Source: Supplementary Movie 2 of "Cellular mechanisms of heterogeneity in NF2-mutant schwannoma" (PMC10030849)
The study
The authors culture primary mouse Schwann cells, isolated from adult sciatic nerve, with or without the NF2 tumour suppressor merlin, and ask how losing it affects cell shape, polarity, cell-cell contact and signalling.

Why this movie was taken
It belongs to a comparison of what happens when two Schwann cells collide. This one shows Nf2-/- cells (Nf2 deleted with a Cre adenovirus); a companion movie shows the Nf2-flox (wild-type) cells. Cells were plated, given 15 min to adhere, and unbound cells were washed away. Imaging is phase contrast with a 20x objective and no fluorescent marker: grey levels show cell outlines and contents, not a specific protein. Single panel with black side borders. One image every 5 min, played at 7 per second; imaging ran for up to 24 h, but the file has about 122 distinct images (roughly 10 h if none is skipped). Many stored frames are repeats. No clock or scale bar is printed, and the time of the first frame after plating is not stated.

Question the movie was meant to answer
What do Nf2-/- Schwann cells do when they meet one another, and how long does any contact last?

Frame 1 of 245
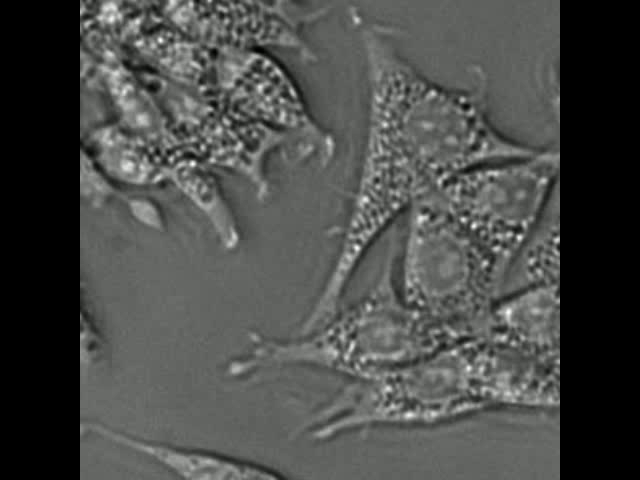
These are Schwann cells, the glia that wrap peripheral axons, taken from adult mouse sciatic nerve and grown without neurons. In other work, cultured Schwann cells are typically slender and bipolar, crawling by actin-driven protrusion and adhering through integrins, and normally two that collide tend to retract and move apart. Merlin, the Nf2 product, links membrane and cortical actin and restrains Rac/PAK and YAP signalling; these cells lack it. The experiment asks whether, without merlin, a collision ends in separation or in lasting contact.

Contact is already established at the start. Several cells form a group in which broad, polygonal bodies abut along their edges while cell-free gaps remain between them, so the sheet is incomplete. A second, more crowded cluster lies across open substrate, and its cell limits are hard to trace. Cells at both margins send blunt or forked processes into the gap, some with thickened tips that are probably exploratory. One cell apart from both groups tapers to a long process, closer to the usual spindle form. Large oval nuclei with nucleoli sit within cytoplasm packed with granules, probably lysosomes, endosomes or lipid droplets. The cells are well spread, but one frame cannot show how long these contacts have lasted or whether they will hold.

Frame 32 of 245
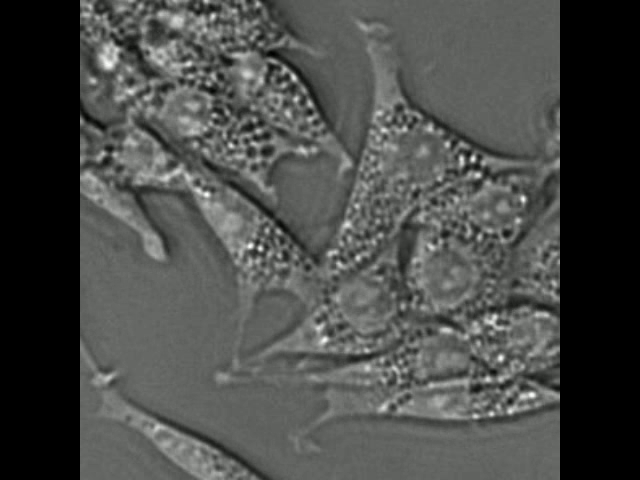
A cell from the crowded cluster crosses the open substrate, meets the neighbouring group and keeps advancing instead of recoiling. It first extends a process with a small spread tip, and its granule-rich cytoplasm follows. The tip reaches the other group at about 25 min of this 40 min interval. The nucleus then makes its largest advance after contact, so forward drive was not switched off. That points to weakened contact inhibition of locomotion, probably with Rac-driven protrusion persisting and adhesions at the tip letting actomyosin pull the body forward. The front has since split, with one branch against the neighbour's body and another reaching its outstretched processes.

This contact has held for only about 15 min, too short to call stable. A second cluster cell is just touching the group's upper cell with a pointed process. Within that group, the triangular gap has narrowed to a slit as cells spread along each other, so older contacts are being extended too. Without the Nf2-flox companion, these frames alone cannot assign this to merlin loss.

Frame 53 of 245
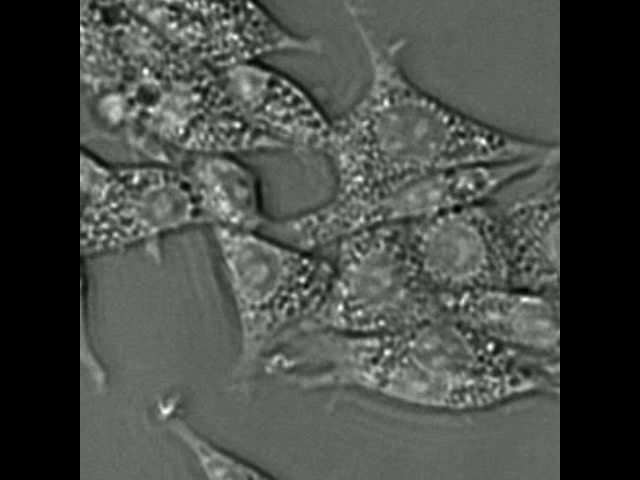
The body contacts hold and broaden over roughly 25 min, so the first collision has now lasted about 40 min. The crossing cell's nucleus moves farther toward the group as its forked front fills in against the neighbour. At least two more cluster cells move up behind it in a chain, probably guided by contact with the cell ahead. The pointed contact with the group's upper cell broadens. A new process reaches the first follower, probably from a slender cell wedged beneath the upper cell, leaving a rounded cell-free pore between the groups. The upper cell's free outer process meanwhile thins to a thread, showing that a free margin can withdraw while contacts grow. The slit inside the group also closes, consistent with continuing contact extension, probably cadherin-supported, though phase contrast cannot identify the junctions.

Not every meeting lasts: the isolated spindle cell moves away, and its tail, which touched a process from a cell at the cluster's edge for about 15 min, separates late and draws into a compact tip. Slender process contacts may therefore be weaker than broad ones, or the cell's traction may simply have exceeded their adhesion.

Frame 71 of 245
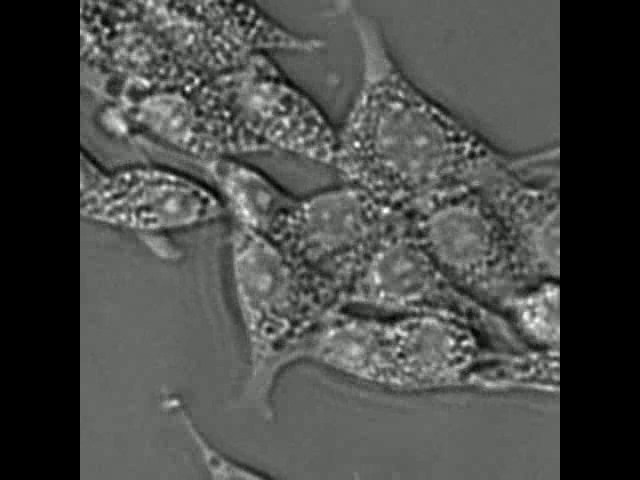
The group tightens as cells inside it move along their neighbours, so lasting contact does not mean immobility. Over roughly 20 min, the slender cell wedged beneath the upper cell drives its nucleus toward the pore, fastest early on, and spreads there as the pore shrinks to a wedge. Protrusion and actomyosin pulling presumably continue while adhesions remodel.

The first collision has now lasted about 1 h. The crossing cell also gains a neighbour below, whose ragged front becomes a smooth concave edge, suggesting shared tension. A slit opens behind that edge late, and the second follower narrows to a pointed contact, so some junctions yield under contraction. The upper cell's outer process thickens again, so its thinning was part of a protrusion-retraction cycle and not a lasting loss to its contacts.

Late on, a cell at the group's far side turns bright and thick, either retracting or rounding for mitosis; no chromosomes are resolved.

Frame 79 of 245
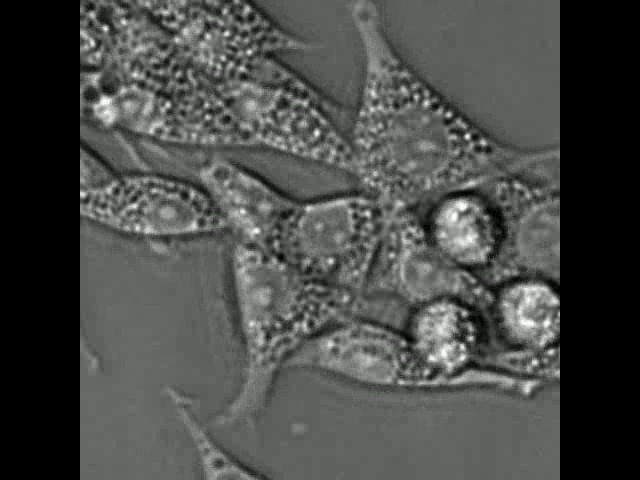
Three neighbouring cells in the group have now rounded up, probably entering mitosis, while the cells around them stay spread and attached. The far-side cell completes its change from a thick mound to a sphere. One central cell and one cell in the lower pair follow within about 10 min, both starting abruptly between one 5-min image and the next. The central cell's granules first gather at its rim around a pale, still visible nucleus, then it becomes bright and spherical. That order fits cells losing focal adhesions while cortical actomyosin and osmotic pressure round them. None blebs or fragments, so death seems less likely, but no chromosome plate is resolved. Three at once could also mean a shared stress; division into two would settle it.

As the lower cell rounds, the slit beside it widens into a pocket, so that slit was probably an early sign of its rounding. The cluster's contact with the upper cell persists. The crossing cell, still held by the group along its inner side, extends a process from its outer end toward the returning spindle cell without clearly touching it.

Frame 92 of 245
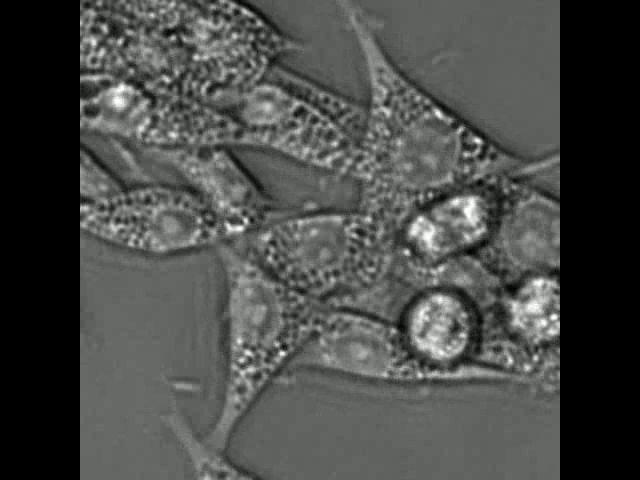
At least one of the rounded cells was in mitosis: the central one now elongates and shows a dark central zone between two bright ends, fitting anaphase or early cytokinesis. It stays spherical for most of these 15 min and changes shape within one 5-min image, about 20 min after it began rounding, as expected once the spindle separates chromosomes and RhoA-driven actomyosin begins to constrict the equator. Two daughters are not yet resolved. The lower cell completes its sphere and the far-side cell stays round, so mitosis is now likelier than shared stress for them too. Neighbours remain packed around all three, so local rounding has not dispersed the group.

Contacts differ in durability. The crossing cell's outer process reaches the spindle cell and stays against it for about 10 min, while its inner side still meets the group about 85 min after the first collision. A fine cluster process seems to touch the upper cell's outer tip briefly, then it is gone. The first follower's junction with the wedged cell narrows to a granule-rich neck as the gap beside it widens, yet the cluster's broad contact with the upper cell persists, suggesting that contact area, tension or both influence survival.

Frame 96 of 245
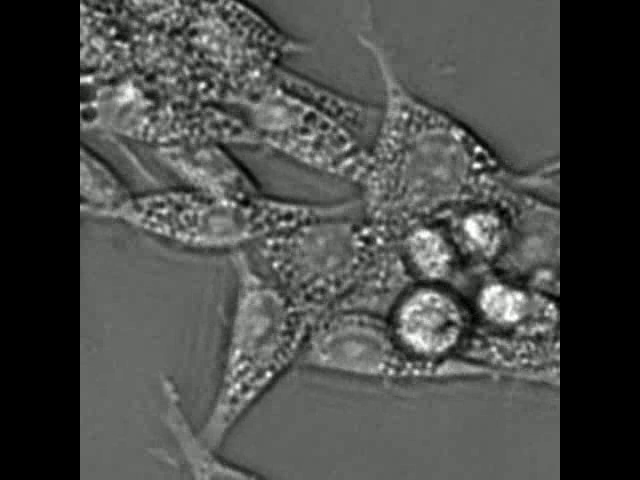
The central cell has now completed division. Within one 5-min image, two bright, rounded daughters lie along its former long axis with a dark cleft between them, confirming mitosis and settling the stress question for this cell. The actomyosin ring has probably closed, although a remaining midbody bridge could not be resolved. The far-side cell is now a smaller, elongated bright body, perhaps a daughter or a cell starting to respread. The lower cell is still round, so the three are not in step.

In the chain, one contact is exchanged for another. The second follower drives its nucleus forward beneath the first and slides a granule-filled front along the wedged cell's upper edge to reach the upper cell, taking the place where the first follower's junction had narrowed. The groups therefore stay joined although the partners change. Meanwhile the upper cell's free process retracts to a thin stalk, while the spindle-cell contact holds. The crossing cell has been in contact with the group for about 1½ h, now with different neighbours from those it first met.

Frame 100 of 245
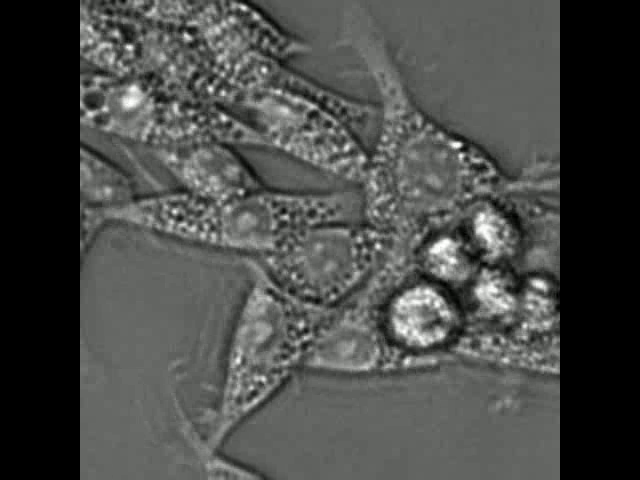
The far-side cell has probably divided too: a second bright, rounded body now lies against the elongated one, where only a small bright spot showed before. This favours division over the respreading I allowed earlier. The central cell's daughters remain rounded and side by side, so they have not yet rebuilt the substrate adhesions needed to flatten. The lower cell stays spherical with a short dark bar inside, perhaps a chromosome plate, but it shows no furrow.

Around them, migration continues even within 5 min. The second follower drives its nucleus forward and its front broadens with granules behind it, still pressed along the wedged cell. The wedged cell has drawn into a compact body with a smooth, convex lower edge, which could reflect cortical contraction or sliding over the crossing cell beside it. The upper cell's free process, thin moments ago, refills into a broad extension, so its retraction was temporary. The spindle cell's free process thins, but its contact with the crossing cell holds.

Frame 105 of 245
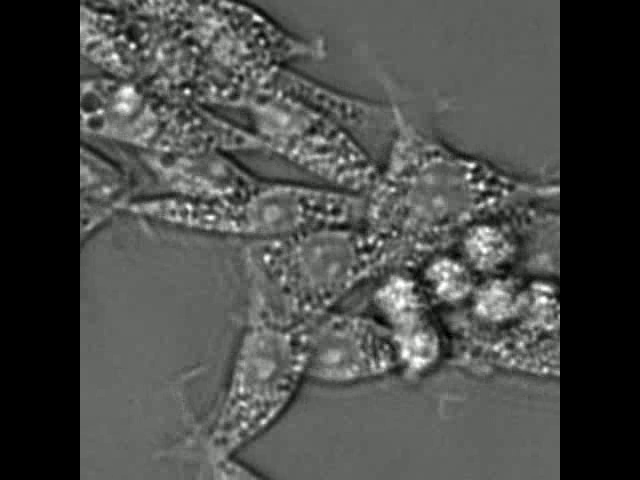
The lower cell is now dividing, so its rounding too was mitosis. About 35 min after it rounded, its sphere has become two bright lobes joined by a narrower waist, which fits an actomyosin ring pinching the equator after the chromosomes separate, and the dark bar seen earlier was plausibly its chromosome plate. The lobes are still joined, so cytokinesis looks incomplete. All three rounded cells therefore appear to have entered division close together. The older daughters remain round but look less bright at their edges, perhaps starting to flatten, though a focus change could do the same.

The neighbours rearrange without dispersing. The second follower's nucleus advances and its front stays against the upper cell, while the wedge behind that front narrows. The wedged cell loses its smooth, convex lower edge and spreads into angular corners, so its compaction was temporary. A pocket opens between it and the dividing cell. The crossing cell slides its nucleus away from the group, thinning its link to the wedged cell, but keeps its contact with the spindle cell. The upper cell's free process collapses to a thread again, suggesting repeated protrusion and retraction. All of this happens within one 5-min step, so its order is unresolved.

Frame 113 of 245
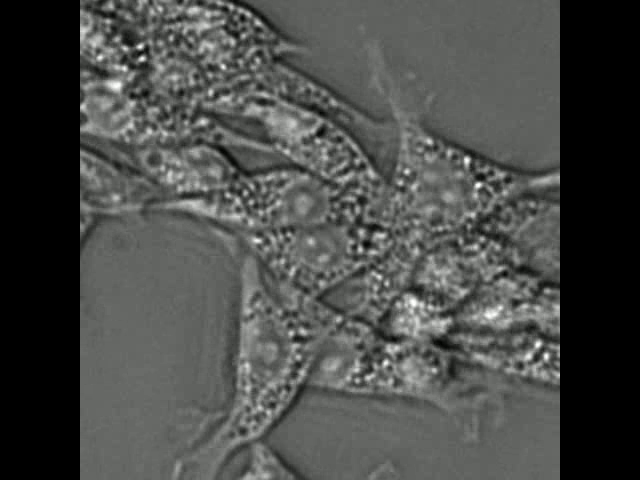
The daughters leave mitosis and respread within the group, so division adds cells without breaking the sheet. Over 10 min the lower cell's lobes first separate into two rounded bodies, completing the visible cleavage, while the older daughters are already flattening, about 15-20 min after they formed. By the end the lower pair has lost much of its brightness and roundness too. Falling cortical tension and rebuilt integrin adhesions probably drive this, with neighbours offering edges to spread along. Individual daughter boundaries are now hard to trace.

Migration continues in parallel. The second follower moves its nucleus and granules forward, its rear thins to a stalk, and its body presses broadly along the wedged cell. The wedge beside it shortens from the front as it meets the cluster cell behind, so contact extends like a closing zipper. The crossing cell re-extends a straight-edged process up against the wedged cell and still touches the spindle cell. The first collision has held for about 1 h 50 min.

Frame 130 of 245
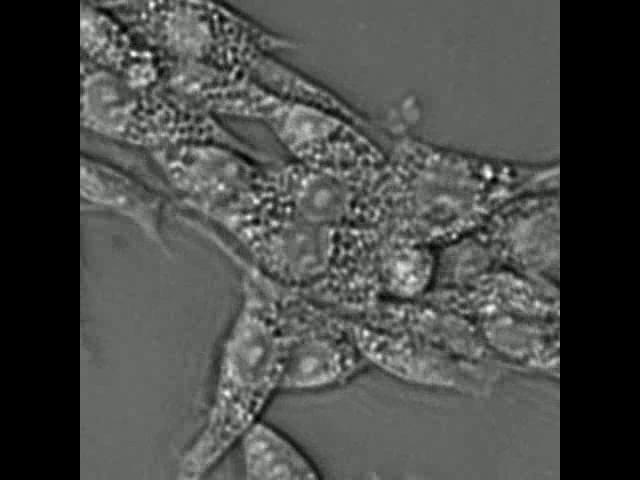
The incomplete sheet is becoming more continuous because cells keep moving over one another's edges instead of withdrawing. Over 20 min, the triangular pocket beneath the wedged cell shrinks from open substrate to a small triangle, then fills with granular cytoplasm. The wedge beside the upper cell closes to a seam at about the same time. Protrusion into these gaps and new adhesion at their corners probably drive the closure. It is not universal: a pore within the cluster stays open, and a notch appears along the lower margin.

Nuclei with nucleoli become visible among the flattening cells at the far side, fitting recovery from mitosis. One compact body, probably a central daughter, loses its distinct outline and then turns bright and sharp-edged again, so respreading may be uneven, or a neighbour may be squeezing it. The upper cell's free process broadens briefly, then collapses into beads at its base, while its contact edges persist. The crossing cell narrows yet keeps touching the spindle cell, which moves in closer, and its top stays joined to the group. The first collision has lasted about 2 h 10 min.

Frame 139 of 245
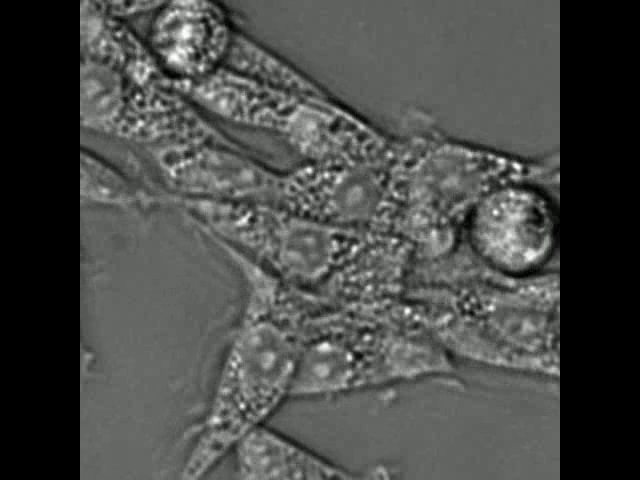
Two more cells round up while still embedded among their neighbours, probably entering mitosis, so crowding has not stopped proliferation here. One lies at the group's far side beside the upper cell, and the other is in the cluster. Both are flat at first, then thicken in the same 5-min step, and both are spherical by the end of these 10 min. The far-side cell passes through a lens shape with pointed ends, as expected if it sheds its spread edges while its cortex contracts. No chromosome plate or furrow confirms division yet. Merlin loss would be expected to weaken contact inhibition of proliferation, but growth factors in the medium could also drive this.

The compact body, probably a central daughter, dims and flattens, so its respreading was only delayed. The second follower's nucleus advances toward the upper cell while the wedged cell's stays put, and a boundary between them becomes clearer. A slit opens beneath the compact body and then largely closes, and a neighbour's process spreads along the lower margin. The cluster's pore persists. The crossing cell has now been joined to the group for about 2 h 20 min, and its spindle-cell contact still holds.

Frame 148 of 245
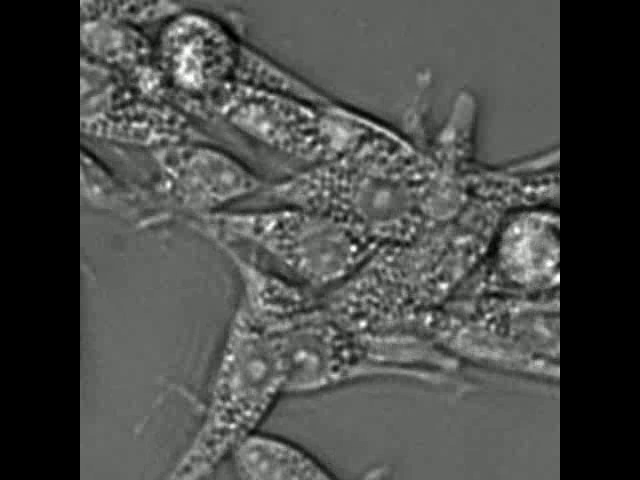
The second follower keeps pulling past the wedged cell, and their long shared side starts to yield at its rear while the front stays attached. A dark seam first appears behind its nucleus; then the nucleus advances, the rear draws to a point and the seam opens into a wedge, all within 10 min. A second slit opens between the wedged cell and the crossing cell below it. Traction is probably exceeding adhesion locally, yet no cell leaves the group.

Free margins still protrude. The cluster sends out a thin process with a spread tip that is gone by the next step, whereas the upper margin's slender sprouts give way to a blunt finger. That finger seems continuous with a small cell squeezed beside the follower, perhaps the late-spreading daughter.

Both rounded cells remain undivided. Granules crowd the cluster cell's rim around a pale centre as it becomes slightly oval, perhaps because a spindle excludes organelles, but neither shows a furrow. The cluster's pore lengthens and narrows. The crossing cell has been joined to the group for about 2½ h, and its spindle-cell contact persists.

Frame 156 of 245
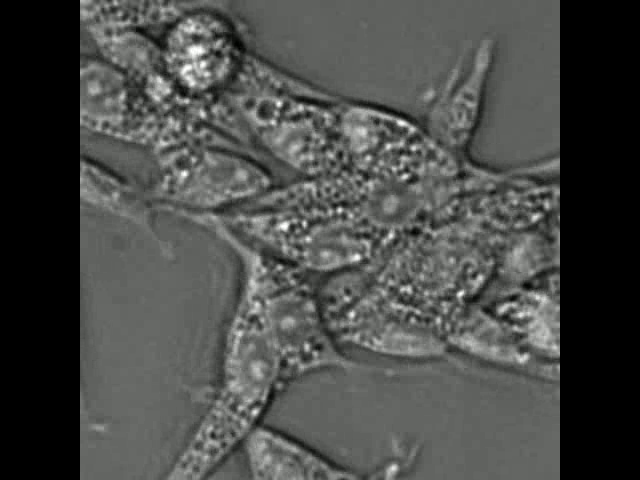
The junctions that were yielding are re-closing, so the opening behind the second follower was a remodelling step and not the start of separation. Within 10 min the wedge at its rear and the slit beneath the wedged cell both shrink toward seams as granular cytoplasm spreads back along them. At the follower's front, a smooth convex border against the upper cell sharpens and is then lost, probably as contraction gives way to renewed spreading. Below, the crossing cell's companion in the lower pair shifts its nucleus inward and withdraws its process from the lower margin, while the next cell along spreads a thin sheet there behind a dark, rounded border. The companion's boundary with the crossing cell stays closed, so retraction is directed and contact survives it.

The far-side round cell becomes oval, then a bright, lens-like body lower down; it may be dividing, but daughters are not resolved. The cluster's round cell is spherical again without a furrow, so its oval shape did not herald division. Granules enter the upper finger, but a dark line now marks its base, so its link to the small cell is unresolved. The crossing cell has been joined to the group for about 2 h 40 min.

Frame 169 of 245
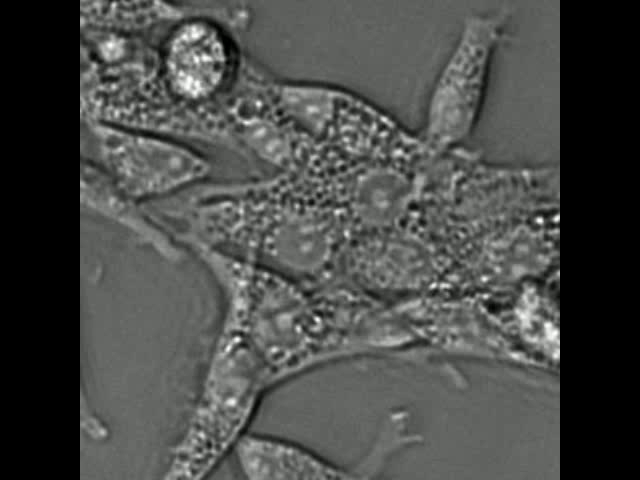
The cells redistribute themselves without dispersing. In the cluster, one cell slides its nucleus away from the crossing chain and fills the old pore. Its pointed end lets go of the chain and a wedge opens behind it, so the pore has been moved more than closed. The tip's withdrawal speeds up at the end, probably because traction from the far side exceeds its adhesion.

The upper finger flares at its tip and gains a pale, probably nuclear zone, just as the pale body of the small cell shrinks away from its base. The finger is therefore probably that small cell, perhaps the late-spreading daughter, crawling out of the group on a narrow attachment. Below, the notch becomes a smooth concave margin early, suggesting tension shared across joined cells. The second follower's nucleus no longer advances as boundaries around the wedged cell blur.

The far-side bright cell becomes round, then irregular, with no daughters resolved. The cluster's sphere has lasted about 35 min without a furrow, no longer than the lower cell waited before dividing. The crossing cell has been joined to the group for nearly 3 h, and its spindle-cell contact persists.

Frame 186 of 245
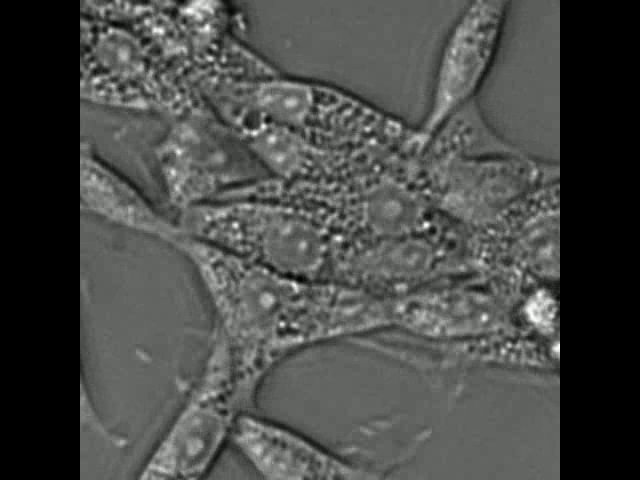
The cluster's round cell has finally divided, so its wait was mitosis, about 40-45 min from rounding to two bodies. The sphere first becomes an uneven two-part body, then two bright, rounded daughters sit side by side, and by the end most of that brightness has dissolved into flat, granular cytoplasm, fitting rapid re-adhesion among neighbours within about 10 min. The far-side bright cell shrinks to irregular compact lumps; it may have divided too, but a dying cell would look similar.

The cluster cell that had withdrawn from the chain reverses late: its nucleus swings back and its body fills most of the wedge, leaving open substrate behind it. Letting go was therefore temporary.

Two cells now pull outward. The small upper cell's body crawls away while its base thins to a tail, and a thin sheet spreads beside that tail. The crossing cell, which made the first collision, also moves its nucleus outward along its contact with the spindle cell, and its link to the group attenuates. Neither detaches, so traction is probably stretching adhesions that still hold. The crossing cell's contact with the group has lasted about 3¼ h, but it is now only a tapered strip.

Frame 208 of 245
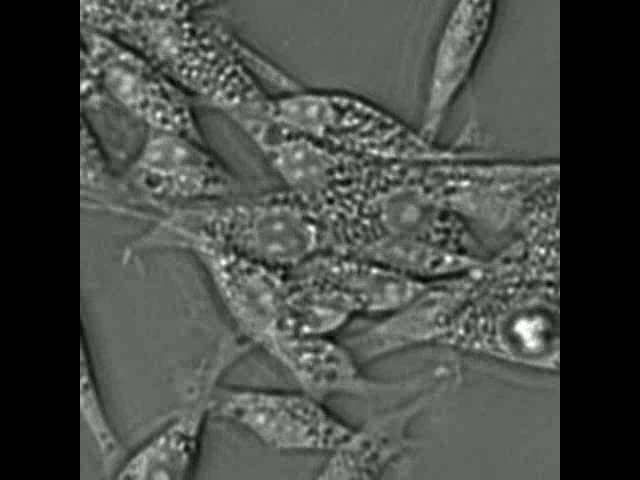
The first collision now comes apart: the crossing cell keeps pulling outward, its link to the group tapers to a touching tip, and by about 3 h 25 min after first contact a narrow strip of bare substrate separates them. The break is brief. It is seen in two images, about 10 min, before the tip flares and bridges to the group again. Traction probably broke the contact and renewed protrusion restored it. Meanwhile, the group's lower cell pushes a granule-rich lobe and a thin process onto the spindle cell, and a fan-like protrusion spreads nearby. The centre stays joined, so attachment lasts at group level while individual junctions turn over.

Tension also opens gaps. A slit beside the second follower's nucleus widens late into a triangular pore, and the returning cluster cell compacts and moves back, reopening its wedge. A neighbouring margin withdraws, trailing fine strands, probably retraction fibres. The upper sheet shrinks as the margin straightens, but the small outer cell stays tethered.

Of two bright far-side bodies, one fades and the other remains compact and lobed, making a dying or engulfed cell more plausible than before, though unproven.

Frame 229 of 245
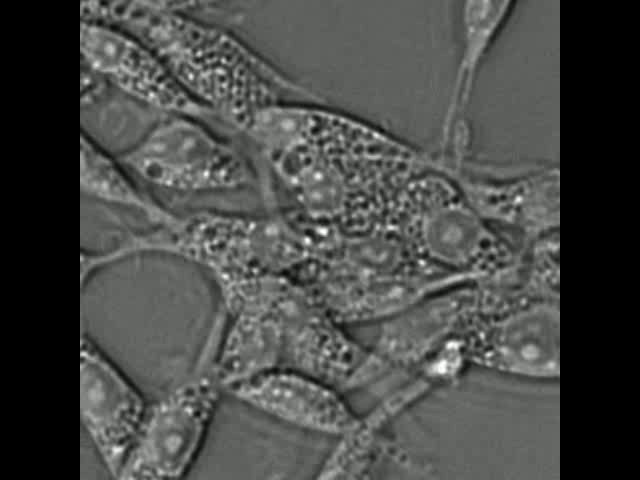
The joined centre keeps rearranging while cells at its edge rebuild reach and contact. Over 25 min, the second follower's nucleus moves steadily into the triangular pore beside it with granular cytoplasm following, leaving only small remnants open, so that tension-opened gap was temporary. This cell, which came from the cluster, now lies deep in the other group. Thin cytoplasm also spreads late across the cluster's wedge, probably through Rac-driven protrusion.

Below, the crossing cell rebuilds its lost contact: its flared tip broadens against the group's lower cell, then narrows to a straight process that still touches. The spindle cell compacts between them. A cell entering from outside the group spreads a broad fan, then replaces it with a straight process touching the far-side cell, so newcomers also join on contact. The margin beside the crossing cell draws into a smooth arc, suggesting tension carried through linked cells. The small upper cell crawls farther out, stretching its base into a long, beaded tether that still appears attached.

The far-side bright body breaks into irregular lumps and shifts across a spread cell whose intact nucleus and nucleolus become visible. That favours apoptotic debris, perhaps carried or engulfed, over mitosis.

